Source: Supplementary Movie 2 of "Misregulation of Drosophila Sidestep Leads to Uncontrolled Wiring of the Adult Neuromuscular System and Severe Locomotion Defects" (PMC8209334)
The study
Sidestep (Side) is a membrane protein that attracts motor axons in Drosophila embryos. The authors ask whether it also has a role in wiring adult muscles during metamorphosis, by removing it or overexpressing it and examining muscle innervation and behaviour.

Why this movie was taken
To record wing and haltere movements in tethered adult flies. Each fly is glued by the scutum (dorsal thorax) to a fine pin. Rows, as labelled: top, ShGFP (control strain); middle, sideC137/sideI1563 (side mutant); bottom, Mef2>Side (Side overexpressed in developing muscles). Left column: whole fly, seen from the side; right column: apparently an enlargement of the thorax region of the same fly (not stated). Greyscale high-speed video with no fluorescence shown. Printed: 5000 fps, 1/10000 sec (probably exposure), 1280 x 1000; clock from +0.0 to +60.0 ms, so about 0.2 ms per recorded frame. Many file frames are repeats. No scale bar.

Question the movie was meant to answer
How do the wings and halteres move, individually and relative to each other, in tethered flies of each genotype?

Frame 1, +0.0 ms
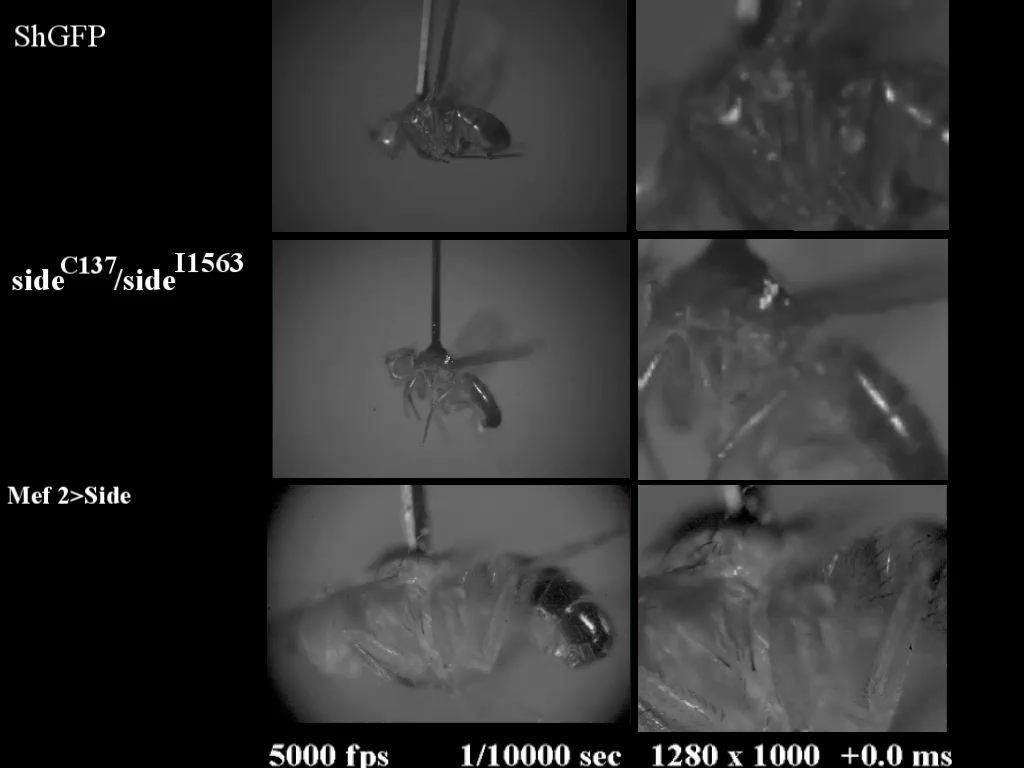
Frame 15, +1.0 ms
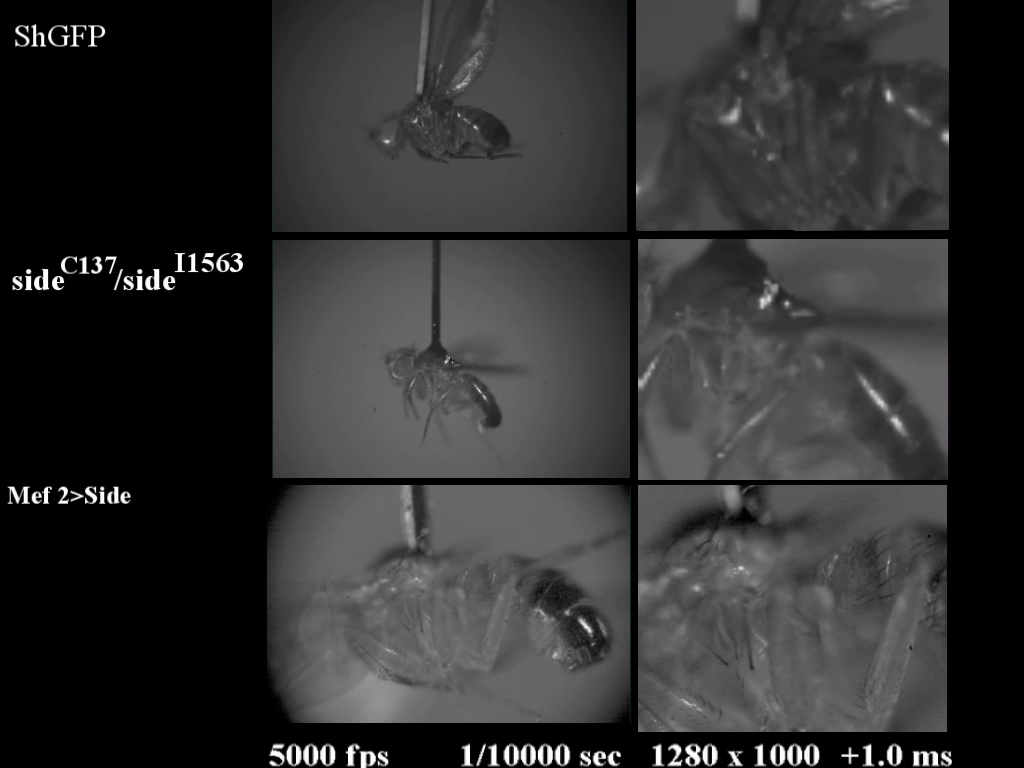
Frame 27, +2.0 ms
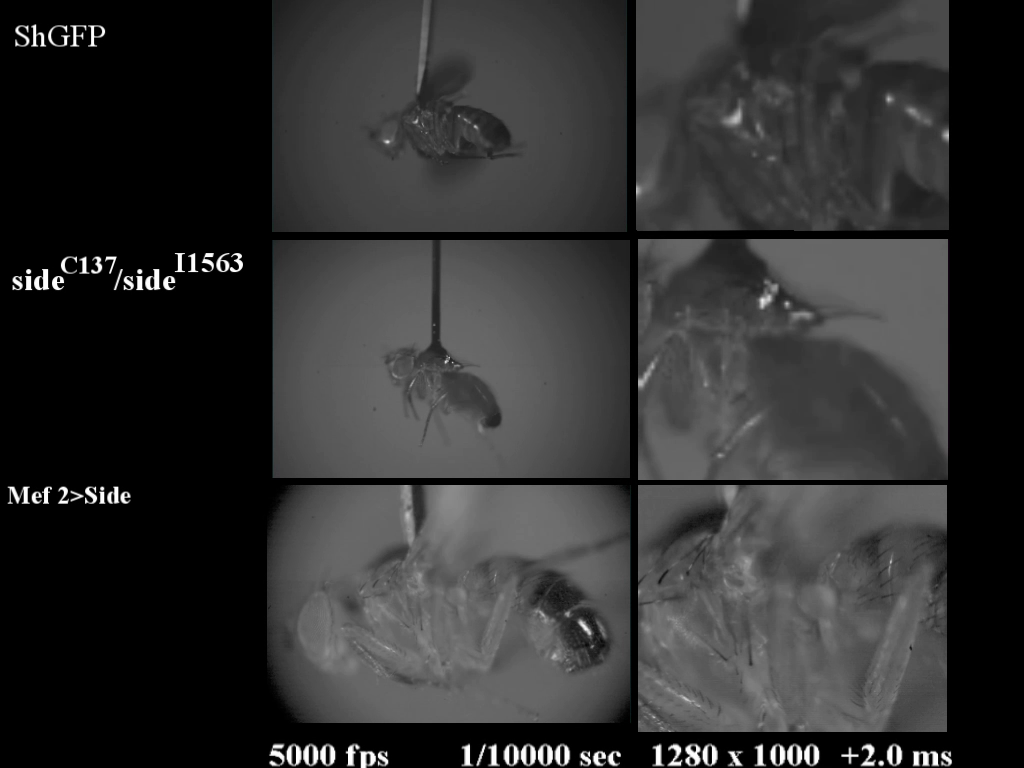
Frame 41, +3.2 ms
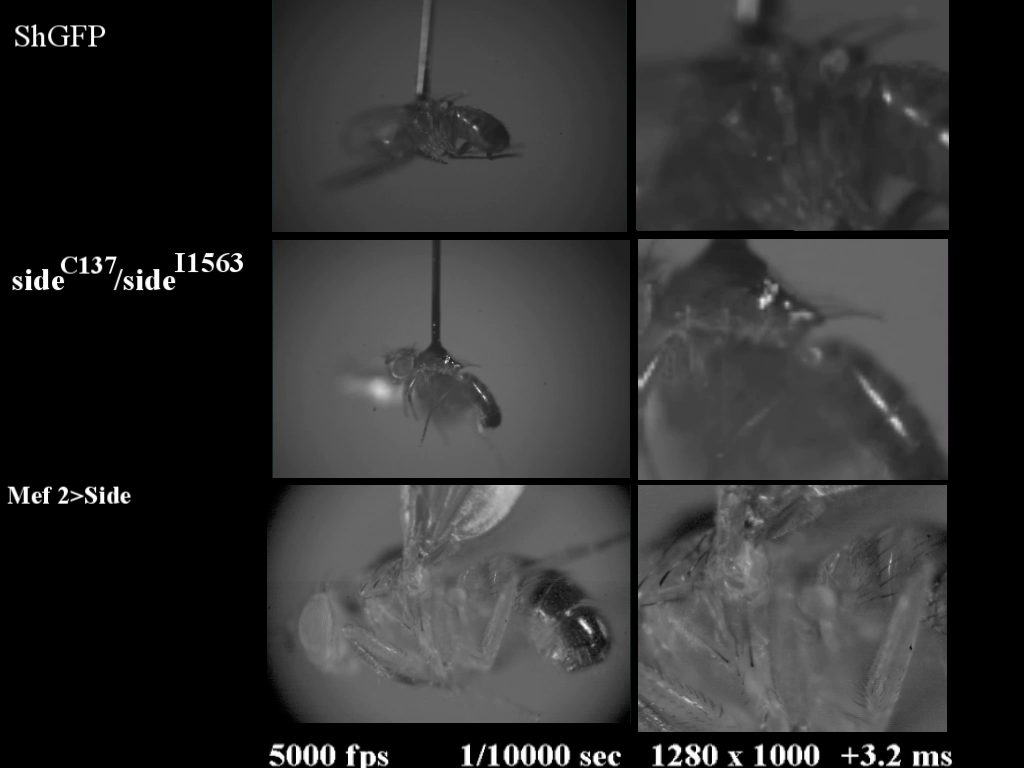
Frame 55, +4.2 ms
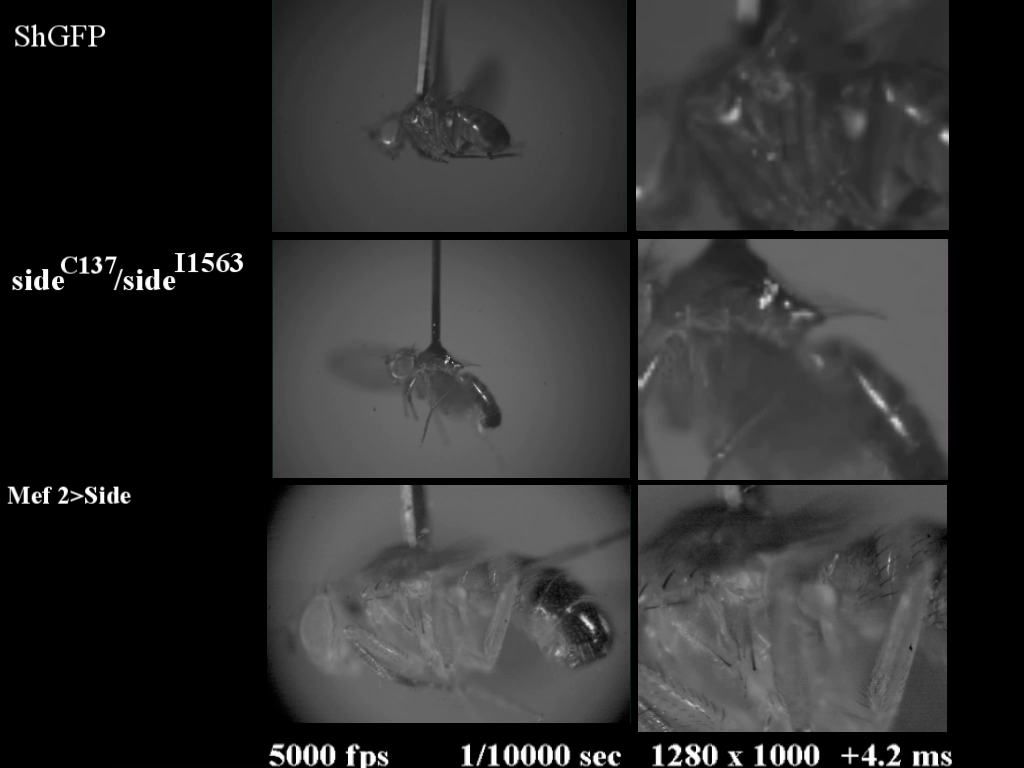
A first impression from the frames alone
Presumed haltere stays parked at mid-height through about 14 wing strokes, which may need more than one failure. Frames: the pale knob keeps its place and outline at every wing phase, for example at ventral reversal (frames 15, 172, 601), dorsal reversal (41, 365, 686) and mid-downstroke (55, 215, 751). The wing repeats about every 4.3 ms. The control's knob swings about four knob widths. Established: the haltere has its own asynchronous muscle, and wings and halteres behave as weakly coupled dual oscillators (PMC8629423, from the notes). Inference: loss of muscle drive alone should leave some linkage-driven motion, and loss of linkage alone should leave the haltere beating at its own rate. Complete stillness therefore suggests that both drives are weak, that the muscle is tonically contracted or stiff, or that something such as a folded leg holds the haltere. Ectopic Side in muscle could act on innervation or on the muscle itself.

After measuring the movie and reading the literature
A still haltere beside a fully beating wing
In the one tethered fly shown with extra Sidestep protein in its muscles, the balancing organ (haltere) stays almost still through all 14 recorded wing strokes, as the authors' own movie legend says happens occasionally; the movie cannot tell whether one fault or several cause this.

What could not be tested comes first: the movie shows one side of one tethered Mef2>Side fly, the haltere muscle was not imaged, and no other movie gives a clean repeat. Every cause below is therefore inference.

Flies steer with halteres, club-shaped hindwings that beat in antiphase with the wings. Each has its own asynchronous muscle, and a thoracic ridge weakly ties its rhythm to the wing's (PMC8629423). The first reader saw the Mef2>Side haltere parked while the wing beats, and argued that this may need more than one failure.

The observation holds, in 14 of 14 stroke bins. The knob, about 38 px wide, never moves more than 2.6 px within a stroke, whereas the control's travels 90 px, about four of its widths. A 2-px oscillation injected into the knob was recovered, so such a beat would have been seen. Its outline is the same in all eight wing phases, and no other beating knob appears in that fly. The frames are genuine: 305 unique images over 60 ms. The wing beats at 231 Hz, above the paper's mean for this genotype and for controls, so this fly's power muscles are not slow.

The stillness is close to complete. After illumination correction the residue at wing frequency is 0.19 px vertically and 0.74 px horizontally. The metapleura beside it moves 1.87 px vertically. This counts against my first idea that a small linkage-driven motion could be seen, and it keeps the two-failure argument alive. It does not prove it: the papers I could open do not say how far a weak linkage alone moves a haltere whose muscle is silent.

The simplest reading is that this haltere's muscle is not driven (about 50%). Side in muscle disturbs innervation of the dorsal longitudinal flight muscles (Figure 4), but that is a different muscle. A mechanical block is a serious rival (about 20%): flies with glued halteres still fly under tether (PMC4736939), although nothing is seen touching this knob. Loss of both drives and a stiff muscle remain possible.

The observation is not new. This movie's legend says halteres in these flies 'occasionally do not move at all despite pronounced wing amplitudes'. Figures 4 and 5 and Supplementary Figure 2 contain no haltere data. The Movie 3 legend calls haltere movements at take-off quite normal, so the effect is at most occasional; the Mef2>Side fly there is too blurred to score. What is added is only the measurement. Moving the wing passively in such flies, and imaging the haltere muscle and nerve, would decide the cause.

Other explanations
Mechanical block (tether glue, leg, debris, joint damage), about 20%. For: one side of one fly; glued halteres are compatible with near-normal tethered wing amplitude (PMC4736939). Against: no contact or glue visible at the knob; the authors say it recurs occasionally.
Both drives lost (first reader's reading), about 15%. For: the knob moves vertically less than the body wall beside it. Against: needs two events, and how far the linkage alone moves an unpowered haltere is not known from any paper I could open.
Tonic contraction or stiff muscle, about 10%. For: knob held at mid-height. Against: the relaxed height in this view is unknown.
Not a haltere, or beating toward the camera, about 5%. Against: round knob at the haltere's place, no other moving knob; a normal stroke should change height or outline in side view.

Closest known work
PMC8209334 (opened): nearest; same movie, same observation in its legend, with no count of flies, trace or mechanism. What is left as new is only the measurement (14 of 14 strokes, residue size).
PMC8629423 (opened, passages): soldier-fly wings and halteres as weakly coupled oscillators, each haltere with its own muscle; lesions the linkage and loads halteres, no silent haltere muscle in the passages read.
PMC4736939 (opened, passages): Drosophila with glued halteres fly under tether; immobility imposed, not genetic.
PMC3704428 (opened): haltere feedback and wingbeat entrainment; no still haltere.
PMC9743010 (opened): Side-Beat structure and function; no match for haltere, flight or adult.
PMC4321282 (linkage paper): tried, not available.

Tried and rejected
Frozen frames: rejected, the same panel changes at each unique frame. Blind tracker: rejected by the control's 90 px and by a recovered 2-px injection. Second, beating knob elsewhere: none seen. Weak flier: rejected for this fly, 231 Hz against the paper's 169 +/- 34 for the genotype and 210 +/- 17 for control. My earlier view that the 1-px residue might be linkage motion, and so argues against the two-failure idea, was withdrawn: after illumination correction the vertical residue is 0.19 px, and the horizontal one is no larger than that of nearby body parts. Brightest-spot tracking jumped between objects and was replaced. Peaks at 673 Hz (control wing) and 281 Hz (side haltere) are harmonics of the beat and were not used.

